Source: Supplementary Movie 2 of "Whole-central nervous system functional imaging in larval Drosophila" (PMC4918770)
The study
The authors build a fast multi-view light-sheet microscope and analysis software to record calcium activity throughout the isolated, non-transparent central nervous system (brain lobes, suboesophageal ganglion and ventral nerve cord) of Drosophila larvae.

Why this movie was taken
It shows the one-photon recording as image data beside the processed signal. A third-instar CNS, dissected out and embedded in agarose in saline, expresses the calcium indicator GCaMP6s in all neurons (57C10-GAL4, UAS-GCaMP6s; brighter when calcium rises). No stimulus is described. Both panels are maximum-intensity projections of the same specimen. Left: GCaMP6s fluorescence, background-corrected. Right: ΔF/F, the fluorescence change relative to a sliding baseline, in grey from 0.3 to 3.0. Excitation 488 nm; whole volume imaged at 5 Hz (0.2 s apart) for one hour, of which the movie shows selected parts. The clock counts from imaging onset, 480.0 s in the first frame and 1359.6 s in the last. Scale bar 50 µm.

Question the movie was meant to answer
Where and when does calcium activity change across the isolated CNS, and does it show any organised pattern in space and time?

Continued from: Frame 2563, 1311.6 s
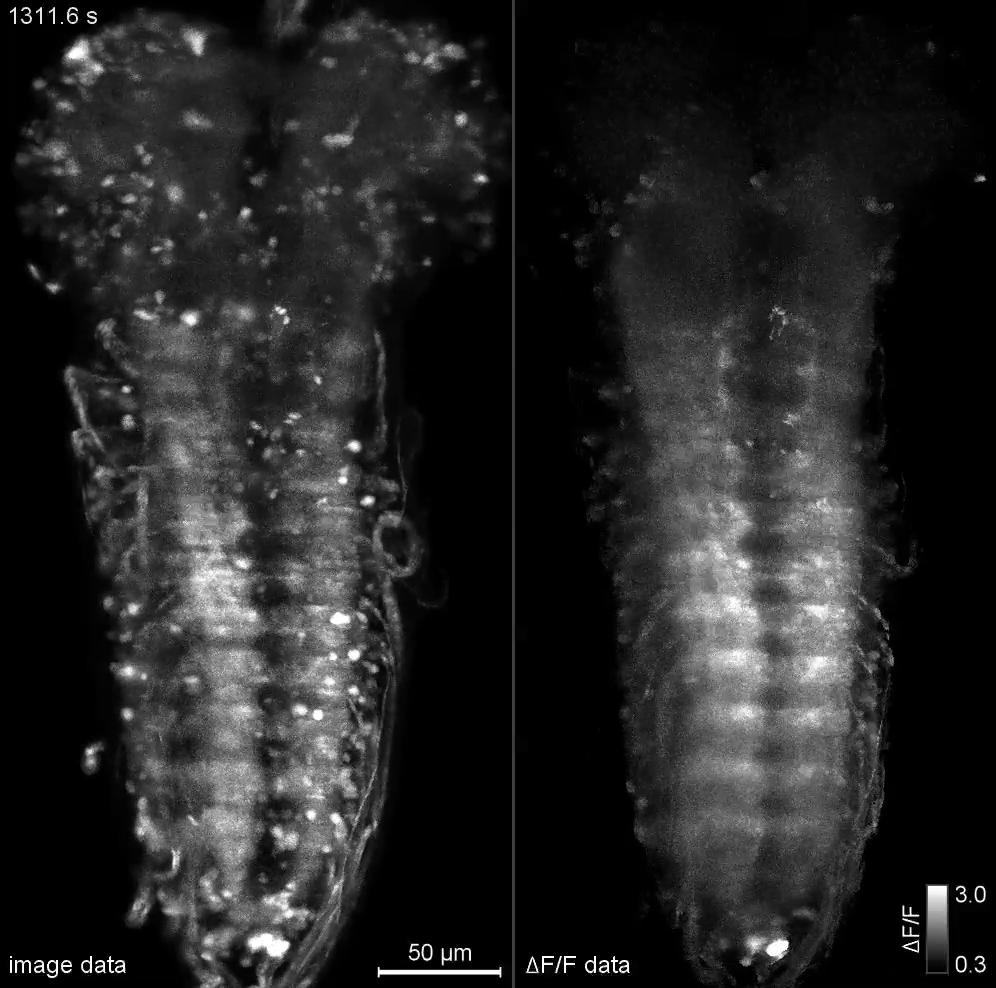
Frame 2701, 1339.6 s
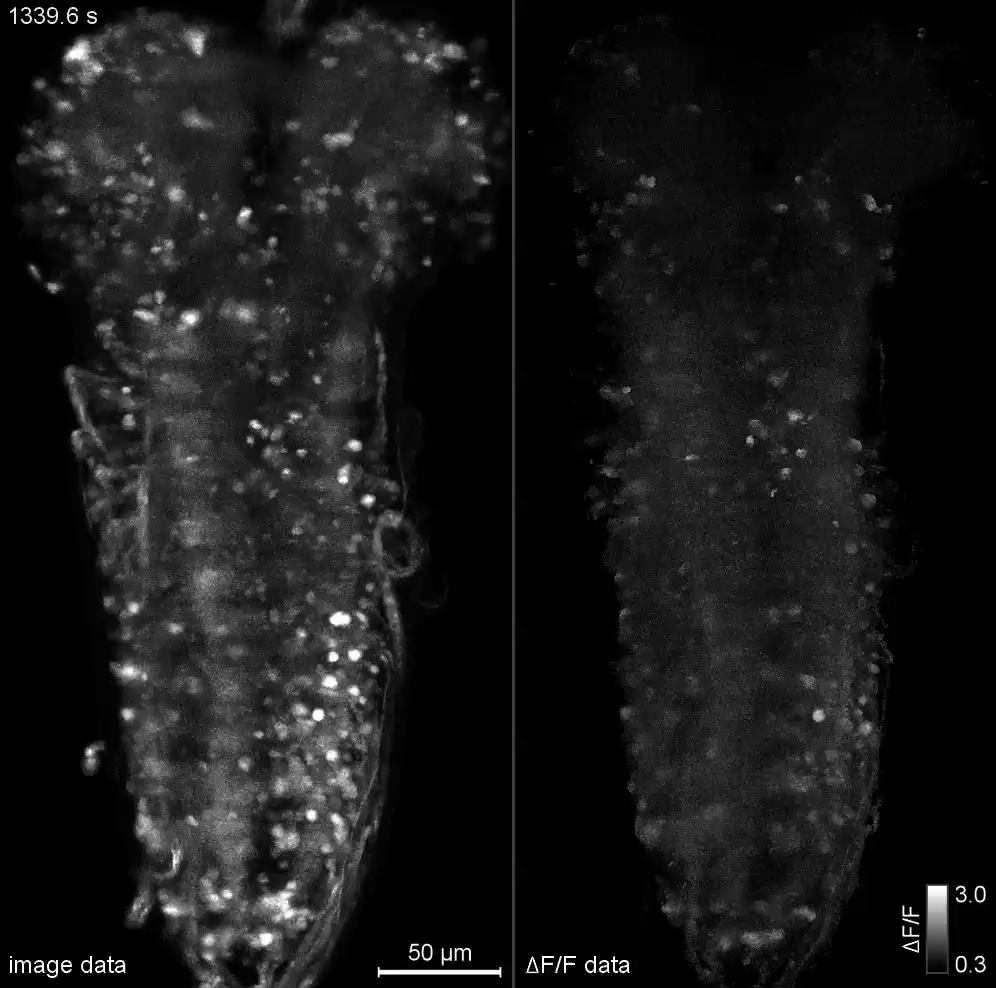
The cord repeats its forward-type wave twice and then falls nearly silent. Between events the abdomen dims only partly; hind-end neuropil brightens for several seconds before each wave. The first peak passes from hind abdomen at about 1321 s to anterior abdomen by 1323.6 s and thorax by 1324 s, leaving weaker signal highest in the thorax at 1325.6 s. The second passes from about 1332 to 1335 s. The two are about 11.5 s apart, close to the rhythm of the earlier forward series, and each crosses the abdomen in just under three seconds. Left and right stay closely matched. Only weak, diffuse neuropil signal remains by 1339.6 s.

The paired patches flanking the midline return before and during the posterior peak at 1321 s, again ahead of the active region. This strengthens the idea of long-range ascending input preparing anterior segments. Nerve roots brighten with both waves, consistent with motor output.

The tip somata are still bright when the first wave starts and lose calcium across both, so they do not follow each wave. A posterior cell group brightens with the first peak and fades slowly, while midline, edge and lobe-base somata outlast the neuropil. Brain neuropil stays faintly raised.

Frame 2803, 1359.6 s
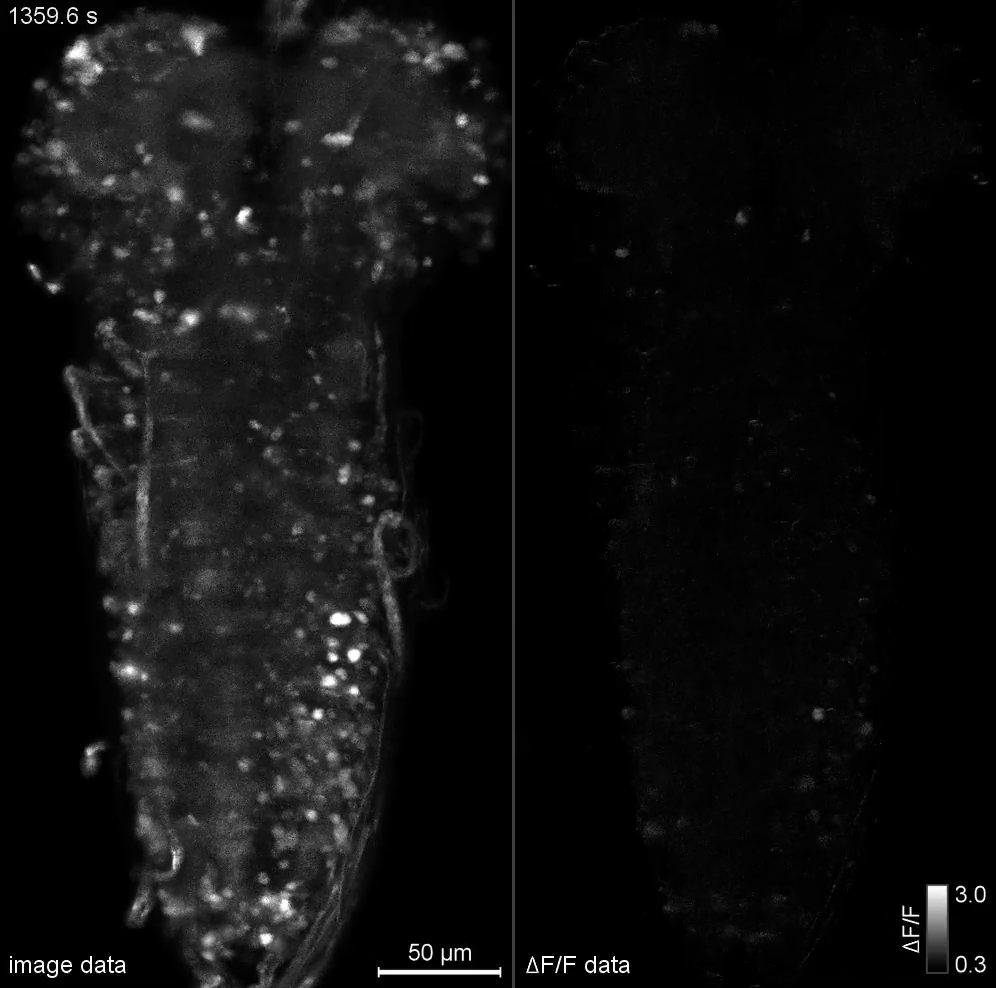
The cord stops its run of forward-type activity and returns to near-complete silence. At the earlier spacing of about twelve seconds, another wave might have started near 1345 s, but none appears, so the rhythm comes in episodes rather than running continuously. The weak, diffuse neuropil signal along the whole cord fades over the next seven seconds or so.

Midline, edge and posterior-tip somata decline more slowly, most by 1353.6 s. Neuropil and midline cells also dim in raw GCaMP6s, so calcium really falls, probably as firing ends and pumps clear it. One posterior soma stays raised to the end, either still firing or clearing calcium unusually slowly.

A medial soma near the lobe bases becomes visible by 1349.6 s and persists while the neuropil is silent, another sign that single neurons fire outside bouts. Brain neuropil stays quiet, and what restarts the cord remains unknown.

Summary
The isolated larval nerve cord generates its own episodes of activity. Each segment's neuropil holds premotor and motor circuits; neighbouring segments probably excite one another in sequence, while cross-coupled circuits usually recruit left and right together during waves. GCaMP6s reports the resulting calcium entry, smoothed in time.

The cord is silent at 480 s, then sends four backward-type waves (493–540 s). After weak bursts and silence, a forward-type wave runs at 595–598 s. Another forward-type wave at 798–801 s turns directly into five backward-type waves by 838 s, about 7.5 s apart. A single forward-type wave passes at about 897–902 s. An anterior ramp from 1131 s leads to four backward-type waves (1145–1185 s) and a weak fifth near 1200 s. From 1226 to 1278 s five forward-type waves follow about every 12 s, fading as they advance; three stronger ones follow between 1304 and 1335 s, before near-silence at 1359.6 s. Five bursts (550, 569, 603, 1245, 1312 s) light many segments almost together. Nerve roots brighten with most waves, suggesting motor output; many somata rise and fall more slowly than neuropil.

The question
The movie answers this well. Calcium changes mainly in ventral cord neuropil, in episodes separated by silence (480.0, 778.8, 1224.6, 1359.6 s). Three patterns stand out: about 14 backward-type and 11 forward-type waves, the peak of each crossing the abdomen in two to three seconds, and anterior activity that alternates between the two sides. Alternation is clear during backward-wave series and nearly absent during forward ones. In other isolated preparations, similar asymmetry resembles turning and depends on the brain and suboesophageal ganglion (PMC4637366). Brain-lobe neuropil rises only weakly, in most strong bouts, and scattered cord light may contribute. Selected excerpts from one specimen cannot give overall frequencies, causes, or any link to behaviour, since muscles are absent.

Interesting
1. Thoracic and anterior abdominal neuropil rises first before some waves in either direction (782, 895, 1131 s), but the hind end leads at 1226 s. It may supply optional shared drive whose outcome is selected elsewhere. Confidence in the order is good; in causation, low. Silencing or exciting thoracic neurons optogenetically while imaging would test this.

2. Paired patches flanking the midline light ahead of hind-end activity in forward-type waves (592, 1252, 1303.6, 1321.6 s). Long-range ascending input may prepare anterior segments. Similar thoracic spots also appear during backward-type waves, so the patches are not exclusive to one direction. Confidence is good for the pattern, low for its role. Candidate lines labelling ascending neurons, imaged and silenced during waves, would test it.

3. Midline and edge somata climb through backward-wave series and outlast neuropil (523, 827, 1189.6 s), but are weakly recruited by the forward waves of 1226–1278 s. They may be modulatory neurons setting cord state, or merely slow to clear calcium. Confidence is high for the lag, low for identity. Transmitter-specific drivers, plus voltage imaging or patch recording, would separate firing from slow clearance.

